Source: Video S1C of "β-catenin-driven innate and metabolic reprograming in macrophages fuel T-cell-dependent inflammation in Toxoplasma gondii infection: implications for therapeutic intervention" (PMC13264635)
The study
The authors infect mouse macrophages, with or without the host protein β-catenin, with the intracellular parasite T. gondii and examine parasite growth, mitochondria, cell death and immune signalling.

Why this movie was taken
It belongs to the part on host mitochondria and cell fate during infection. The printed label reads MΦ β-cat-FL/FL + T. gondii: macrophages from β-catenin-flox mice, the control genotype that still has β-catenin, infected with parasites. By the paper's matching confocal experiments, green is GFP in the parasites (RH strain), red is MitoTracker (mitochondria) and blue is DAPI (nuclei); a grey transmitted-light image appears in some frames. One panel is shown at a time, with colours merged or the red channel alone. PV in the printed text means parasitophorous vacuole, the compartment in which parasites live. The paper calls this live imaging, but no clock or frame interval is given, and it is unsure whether all frames are one continuous sequence of the same cell. Scale bar 5 µm.

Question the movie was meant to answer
Where are the host cell's mitochondria relative to the parasites, and do the mitochondria, nucleus and cell change during infection?

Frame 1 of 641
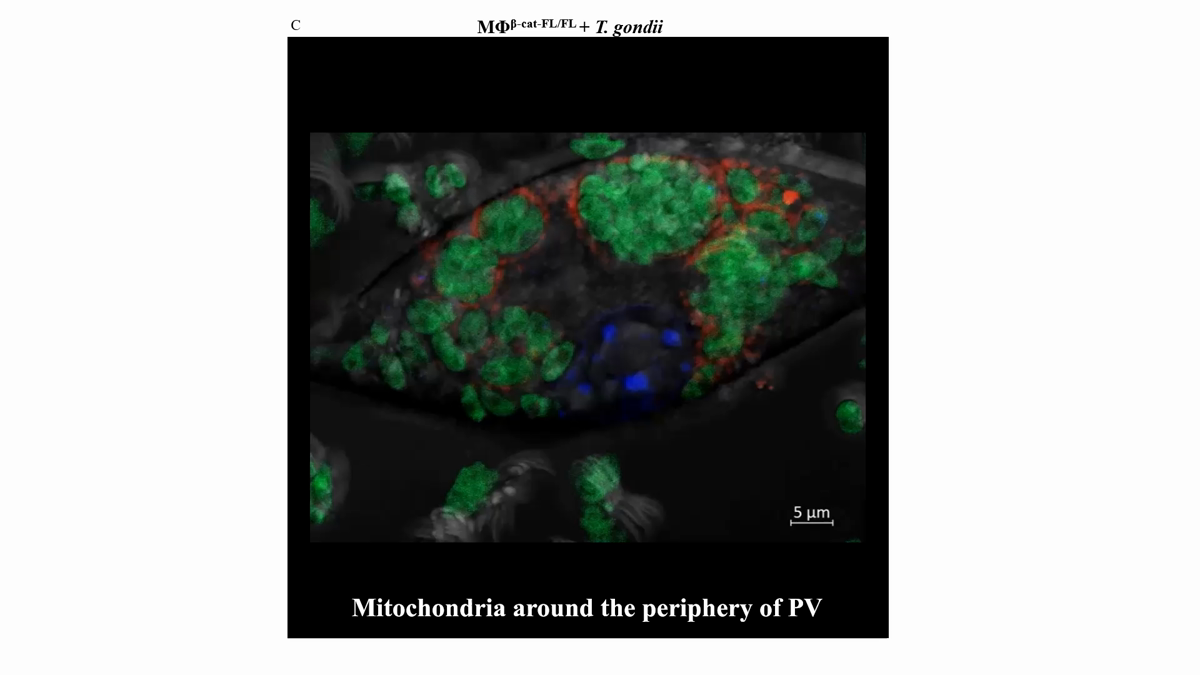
This β-catenin-sufficient macrophage is already at an advanced stage of infection, carrying many GFP-expressing *Toxoplasma* at once. Tachyzoites invade actively and seal themselves in a parasitophorous vacuole, which largely avoids fusion with lysosomes. They then divide by endodyogeny, two daughters forming inside each mother, while drawing nutrients from the host. Here the largest vacuole, about 16 µm across, is tightly packed with parasites, probably after several rounds of division. Smaller vacuoles with one or a few parasites suggest later invasion or slower growth, though a single optical plane could also cut through only part of a vacuole.

MitoTracker-labelled host mitochondria form thin, broken rims around several vacuoles and fill the gaps between them, while the central cytoplasm has little signal. In other work, RH parasites tether host mitochondria through the vacuole-membrane protein MAF1; crowding by the vacuoles could add to the pattern here. The nucleus lies near the cell margin, perhaps displaced by vacuoles, and its bright DAPI foci resemble normal mouse chromocenters, so they do not by themselves indicate apoptosis. The cell outline appears intact, with more parasites outside it. The movie asks whether this mitochondrial arrangement, the nucleus and the host cell hold or change.

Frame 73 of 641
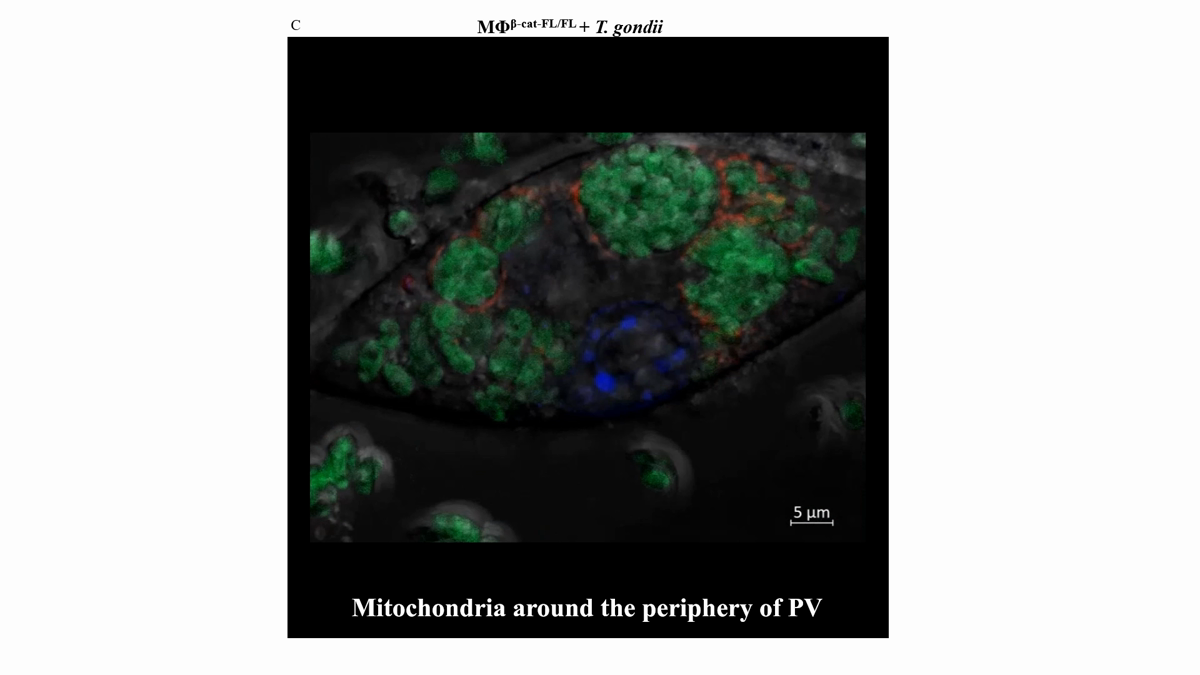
The macrophage is still containing its parasites: its outline stays closed, and no vacuole visibly opens or releases tachyzoites. The large vacuole keeps its size, about 16 by 13 µm, while its packed parasites become easier to distinguish, so there is no clear growth or division over this interval.

Host mitochondria remain along the large vacuole and between its neighbours, consistent with stable contacts, but MitoTracker gradually weakens, most visibly around the smaller vacuoles and beside the nucleus. Parasite GFP in the large vacuole falls at a similar rate, by over a third, with no sign that the parasites are failing. That shared loss makes bleaching a likelier main cause than falling membrane potential or mitochondrial loss, though neither is excluded. Focus contributes too: parasites near the nucleus blur, and the DAPI foci change within a still-rounded nucleus, through rotation or a new plane, without collapse or fragmentation.

Parasites outside the cell change position from one snapshot to the next, with curved streaks in transmitted light. This may be actin–myosin-driven gliding or twirling, although passive drift is possible; those inside largely hold their places.

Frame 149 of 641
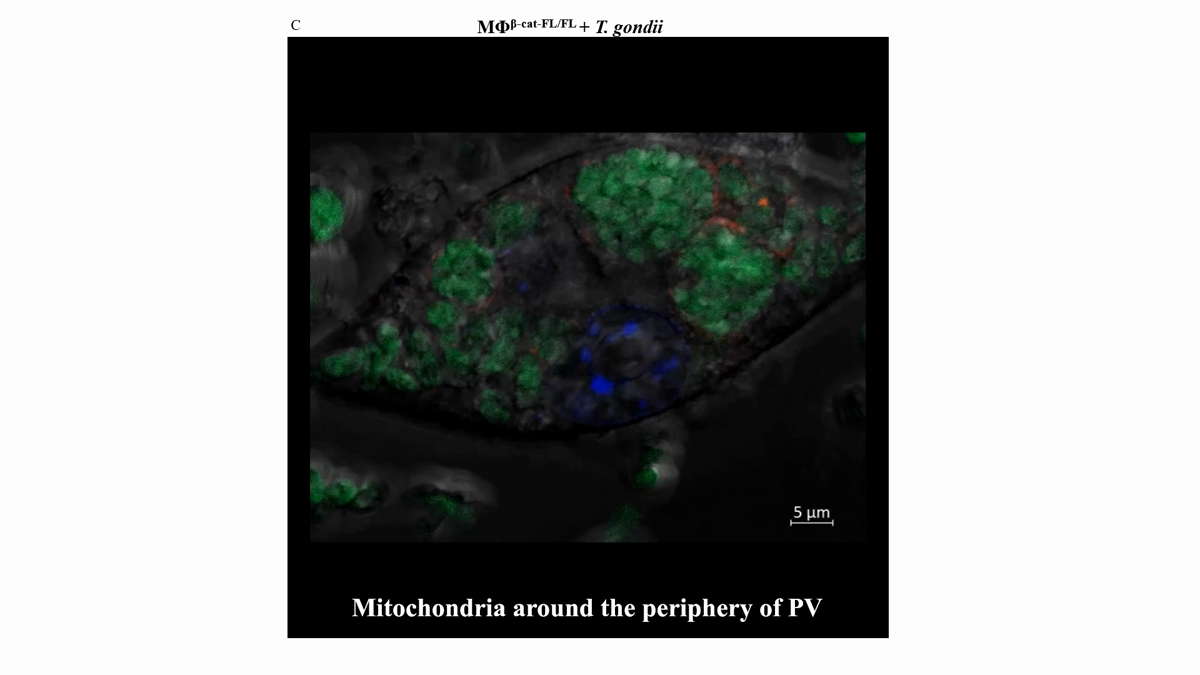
The macrophage's mitochondria are losing MitoTracker signal across most of the cell, now including the large vacuole's rim, which had held best. Thin segments persist, chiefly between the large vacuole and its neighbours, so contact may continue where signal is weak. The DAPI foci stay sharp and nearly fixed, making focal drift alone a weaker explanation than before. Parasite GFP keeps falling as well, but more slowly, so bleaching probably explains part of the loss and depolarization or mitochondrial loss could add to it.

The compact MitoTracker spot in the neighbouring parasite cluster, present since the start, dims to a trace and then returns. A body passing out of the optical plane and back would do this more readily than a mitochondrion losing and regaining potential. Another spot beside a smaller vacuole appears briefly and fades. These could be rounded or clumped host mitochondria, but also a parasite's own mitochondrion, since the dye can label both.

The tachyzoites shift modestly within the cell, some lying closer to its tapered end, and two vacuoles acquire more lobed outlines as individual parasites stand out. Parasite movement or a slight plane change could explain this; neither division nor egress is evident. The host cell outline remains closed, and its nucleus neither shrinks nor fragments.

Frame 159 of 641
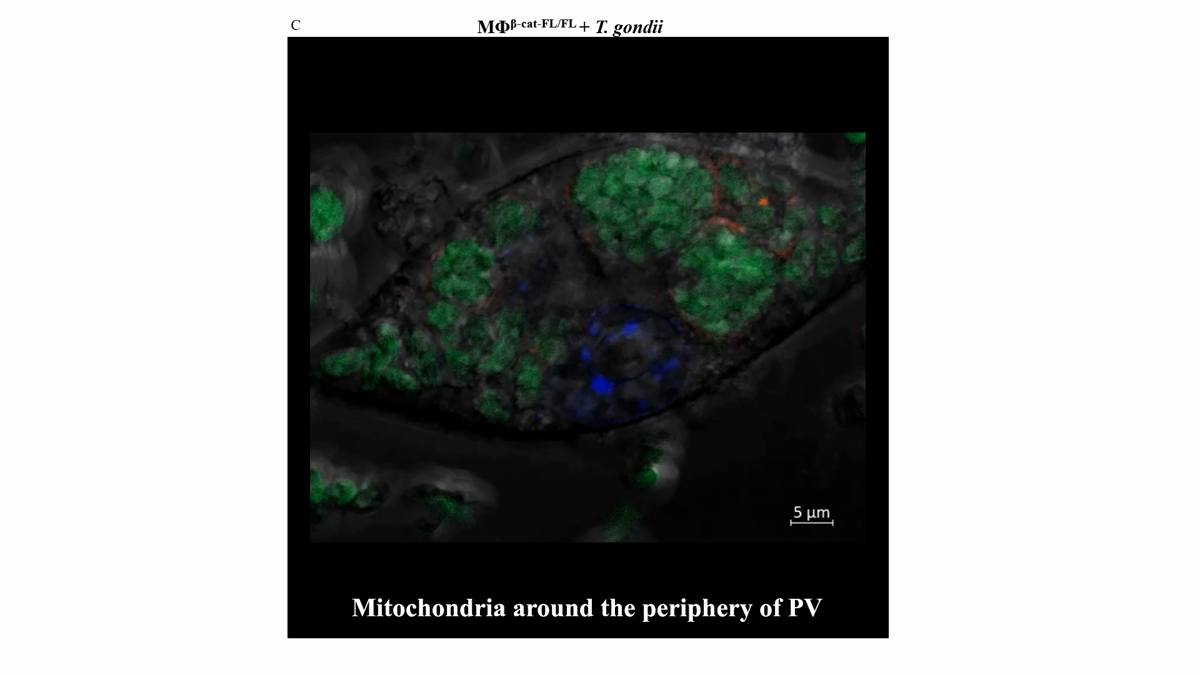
The macrophage, its mitochondria and its parasites show no clear change over this short interval. The MitoTracker-labelled segments between the large vacuole and its neighbours stay in place, as does the compact bright spot in the parasite cluster. The signal loss noted earlier therefore does not visibly advance here. Even the fine texture within the parasites is almost unchanged, so this may be the same image held on screen and is weak evidence for biological stability.

The nucleus still looks organised rather than dying. DAPI-bright chromocenters surround a dark, rounded region, probably a nucleolus, and a thin DAPI rim follows the nuclear edge, as in many healthy mouse nuclei. A fainter DAPI haze with one small focus lies in the cytoplasm between the vacuoles. It could be a second host nucleus mostly outside this plane, but one optical section cannot settle that.

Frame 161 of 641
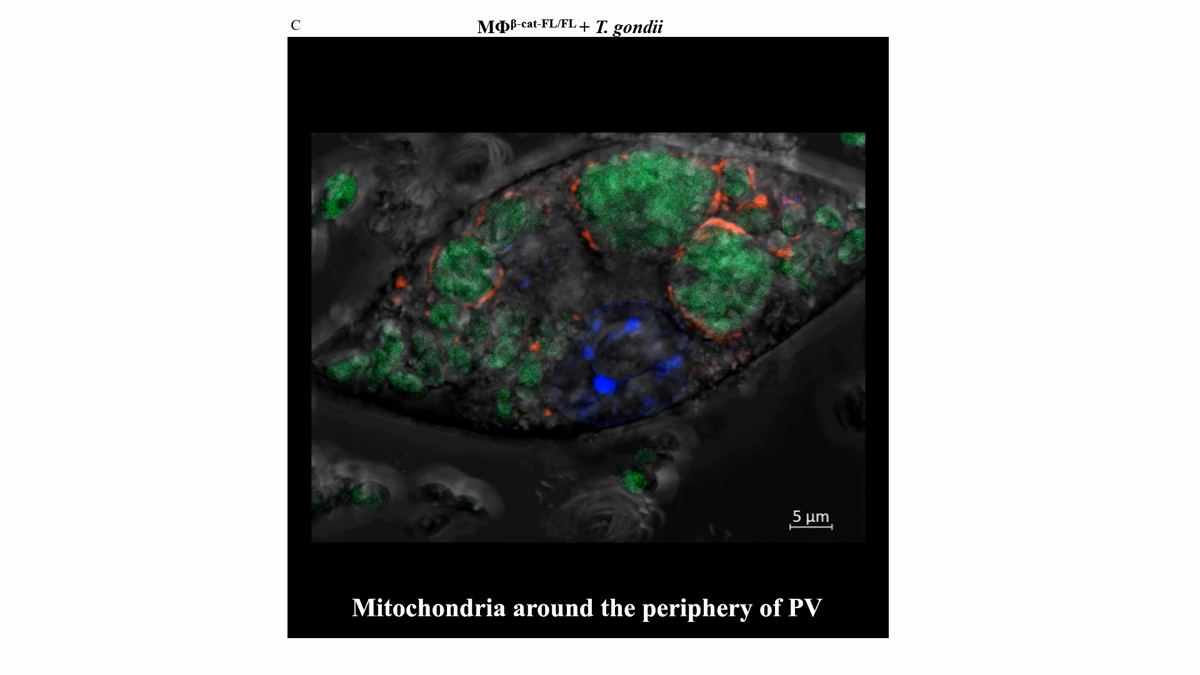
The macrophage's mitochondria have not suddenly recovered; the same cell is now shown at its next recorded time point, apparently with brighter settings and a slightly different plane. MitoTracker returns at nearly all vacuoles in a single step, while DAPI and transmitted light also rise about 1.5-fold. The nucleus, vacuoles and their neighbours match the view just before this step far better than the start, so this is not a return to an earlier, healthier stage. Repolarization would not brighten every channel together. The mitochondria were therefore still largely in place when the signal looked lost, which weakens mitochondrial loss as its cause but cannot rule out some depolarization.

The stronger signal shows where mitochondria lie. They form curved segments just outside the parasites' GFP, capping the second-largest vacuole, flanking a smaller one and filling gaps between neighbours, while cytoplasm beside the nucleus has little signal. That placement fits host mitochondria held against vacuole membranes, probably by tethering, with crowding still possible. The compact spot now sits among such segments, favouring a host origin without proving it. The nucleus and cell outline remain intact.

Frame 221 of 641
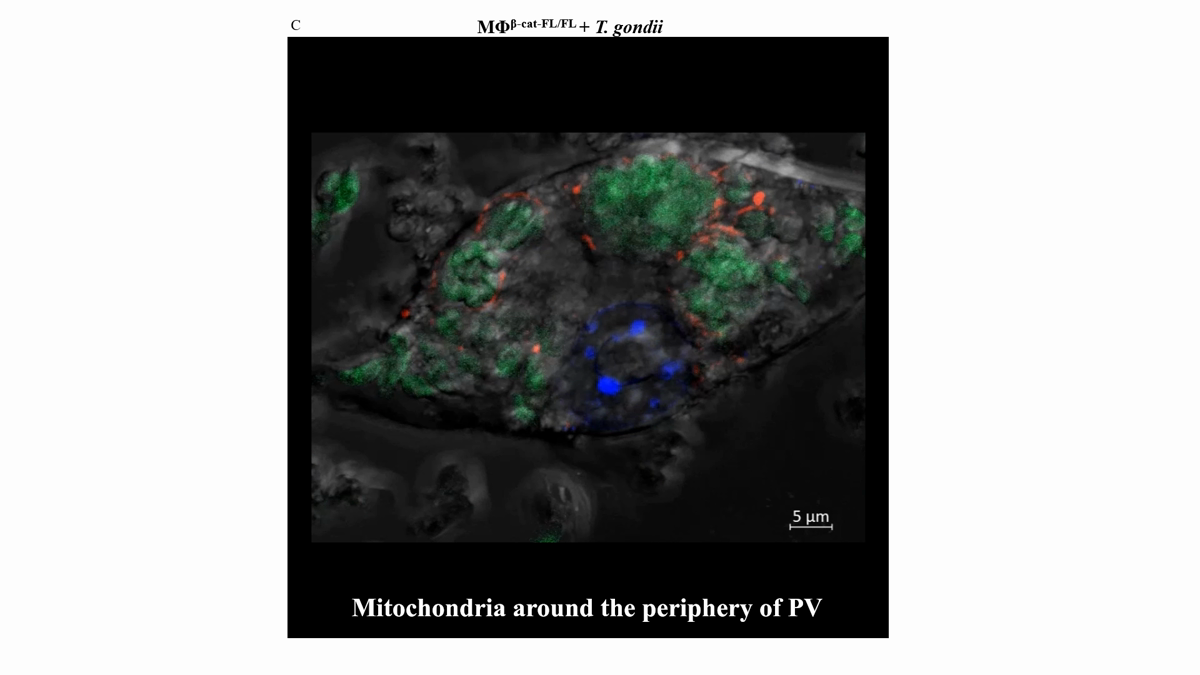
The macrophage's mitochondria still border the vacuoles, but contacts at different vacuoles now change in opposite directions. The thick MitoTracker cap on the second-largest vacuole thins into short segments, while a fine rim becomes clear around the elongated vacuole near the opposite cell edge. Bleaching or cell-wide depolarization alone would not add a rim, so mitochondria have shifted locally or the optical plane has moved. The second-largest vacuole also turns from smooth to lobed and the cytoplasmic DAPI haze fades, favouring a plane change. Overall, MitoTracker falls by about a third and parasite GFP falls too, as in the earlier fading, so shared bleaching probably continues.

Parasite organisation becomes clearer: the small round vacuole shows tachyzoites around a dark centre, like the rosettes that repeated synchronous division produces elsewhere, and its elongated neighbour holds slender parasites side by side. Beside the second-largest vacuole, a rounded granular body about 6 µm wide and without GFP comes into view. It might be a host vacuole or a compartment of dead parasites, but nothing here identifies it. No division or egress is visible. The nucleus keeps its chromocenters and size, and the cell outline stays closed, so nothing here indicates host death.

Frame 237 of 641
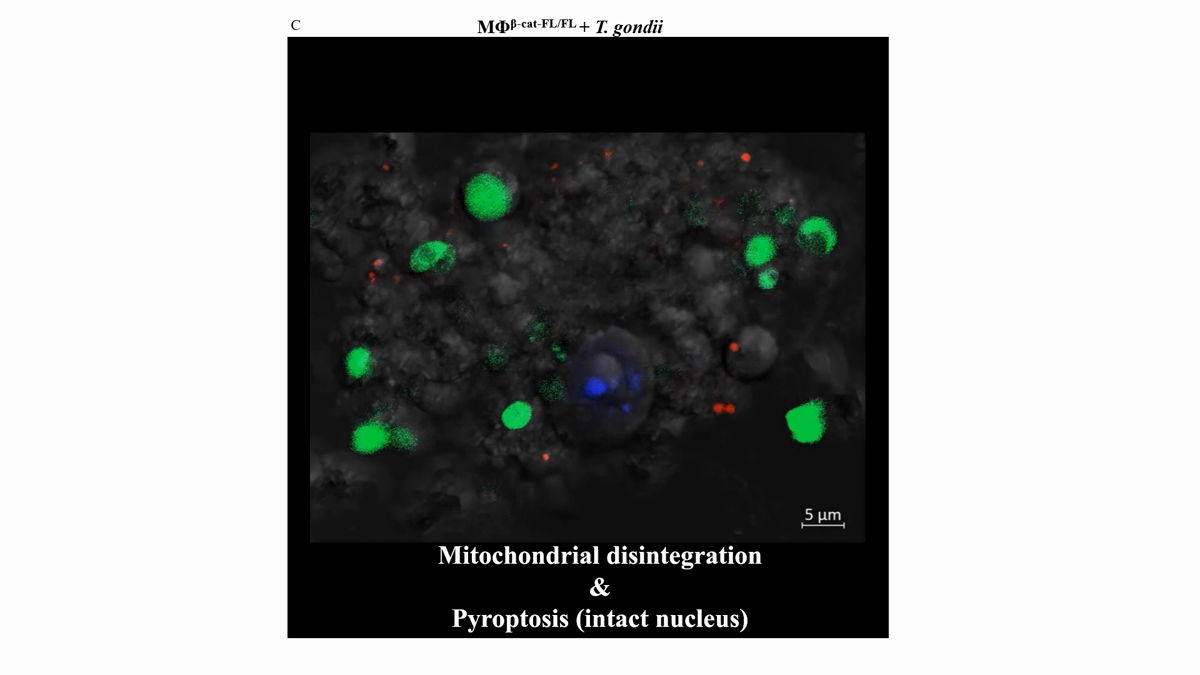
The movie now cuts to a macrophage in a far more damaged state, either a different cell or the same one much later, so the collapse itself is not shown. Its MitoTracker signal survives only as scattered dots, without vacuole rims. Mitochondria that have fragmented and mostly lost membrane potential would look like this. The cytoplasm is coarse and granular with no clear closed edge, and a smooth sphere about 6 µm wide at its margin could be a swollen membrane bleb.

The nucleus is rounded and unfragmented, with a few DAPI foci, arguing against late classical apoptosis. It is smaller than the earlier nucleus, though cell or plane may differ. Pyroptosis, in which gasdermin pores swell and rupture the membrane, fits the printed label, but no gasdermin or caspase marker is shown; other necrosis or egress-related lysis fits too.

The packed rosettes are absent. Parasite GFP instead fills isolated, mostly rounded bodies, some apparently outside the cell, perhaps stressed or dying tachyzoites or small vacuoles.

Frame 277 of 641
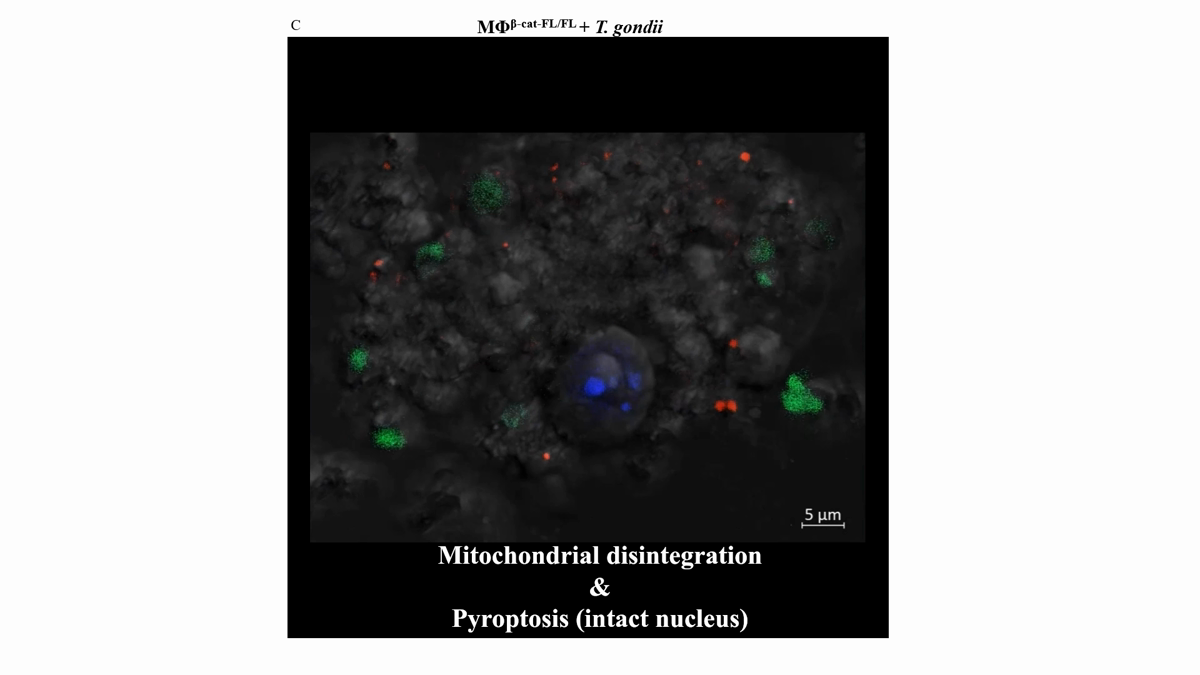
The parasites lose most of their GFP between just two snapshots of the wrecked host cell, which itself stays almost still. Tachyzoites that were solidly bright become faint and grainy, each keeping only about 2–25% of its signal, and the dimmest ones near the nucleus disappear. DAPI and MitoTracker are unchanged overall, so a focus shift alone is unlikely. Ordinary bleaching also fits less well, because in the intact cell GFP fell only gently per snapshot and MitoTracker fell at least as fast. A changed GFP setting, a long unseen interval or leakage of cytosolic GFP from dying parasites remains possible; the unequal losses fit leakage without proving it. The body outside the cell is among those keeping most signal while shifting and becoming lobed, through movement, deformation or dimming of its edges.

The remaining mitochondria neither move appreciably nor rejoin into a network, as expected after host transport and energy supply have failed. The smooth sphere at the cell margin becomes less sharply bounded and rougher, perhaps a bleb collapsing, though transmitted-light focus could contribute. The nucleus stays rounded and unfragmented, still compatible with lytic death but not proof of pyroptosis.

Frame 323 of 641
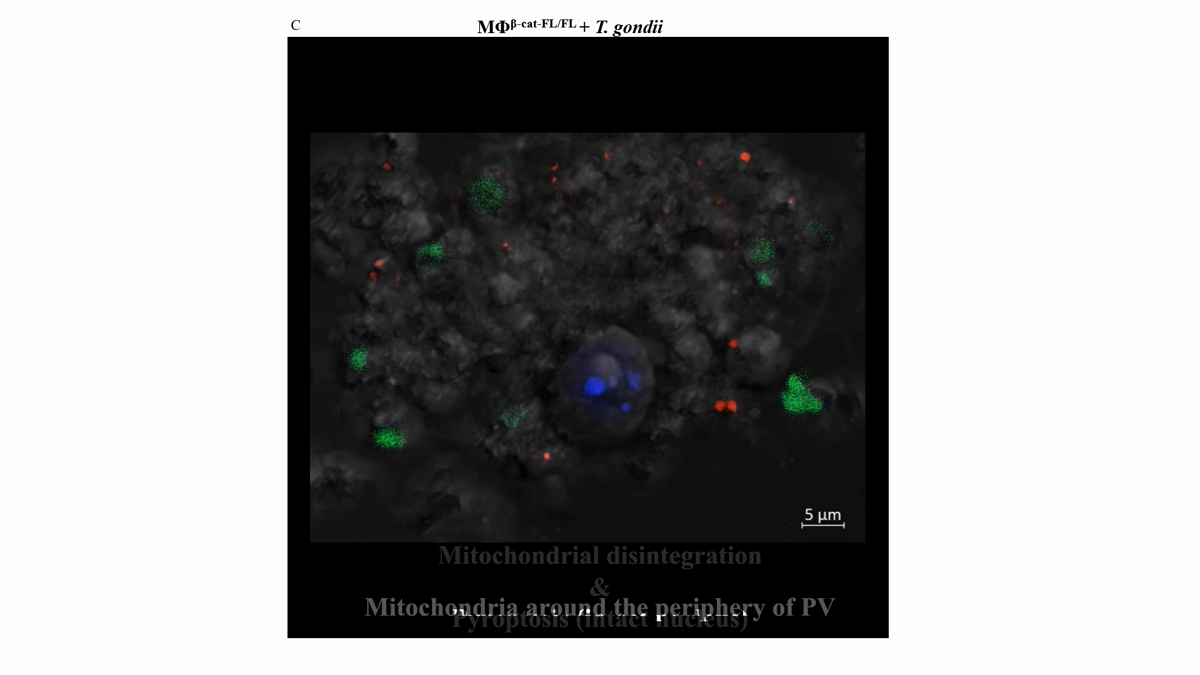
The wrecked host cell, its mitochondria and the parasites show no change. Even the grain within the GFP bodies is identical, so this is almost certainly one image held on screen. It cannot show that the parasites' GFP loss has stopped or that the nucleus is stable over time.

The still image does show how far the earlier arrangement is lost. The remaining MitoTracker-positive bodies are compact, roughly 1 µm dots, including a bright pair near the smooth sphere, and most lie several micrometres from any GFP body. Rounded, fragmented mitochondria that are no longer held at vacuoles would look like this, although unlabelled or depolarized mitochondria could remain there unseen. The nucleus keeps a smooth, rounded edge around separate DAPI foci, which fits lytic death without identifying pyroptosis. The incoming label about mitochondria around the PV does not describe this image and probably introduces the next segment.

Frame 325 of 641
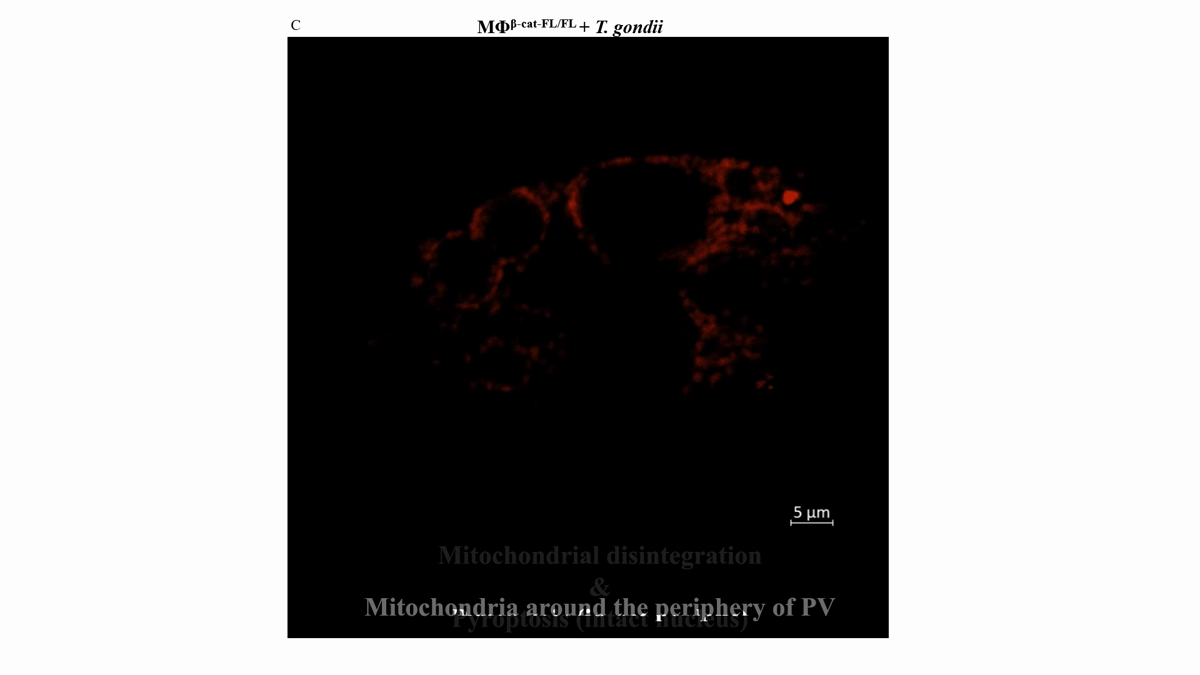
The macrophage's mitochondria have not reassembled: the movie cuts from the wrecked cell to MitoTracker alone and replays the first view of the intact cell, with the same vacuole layout and compact bright spot. This is not recovery.

Without the GFP, mitochondria clearly outline the vacuoles as beaded, broken arcs. They almost encircle a smaller vacuole, about 8 µm wide, near the cell edge away from the compact spot, and they fill the gaps between the largest and second-largest vacuoles. A thin layer also lies between the largest vacuole and the cell edge, but its side toward the central cytoplasm is nearly bare. Tethering would explain the close contact, yet this unevenness suggests that contact sites are patchy or that crowding also matters. The beading could mean short mitochondria, or tubules cut by the optical plane.

The vacuole interiors are almost dark, so the packed tachyzoites' own mitochondria give little detectable signal here, though weak signal could be hidden because the background is cut to black. That favours a host origin for the rims, and weakly for the compact spot.

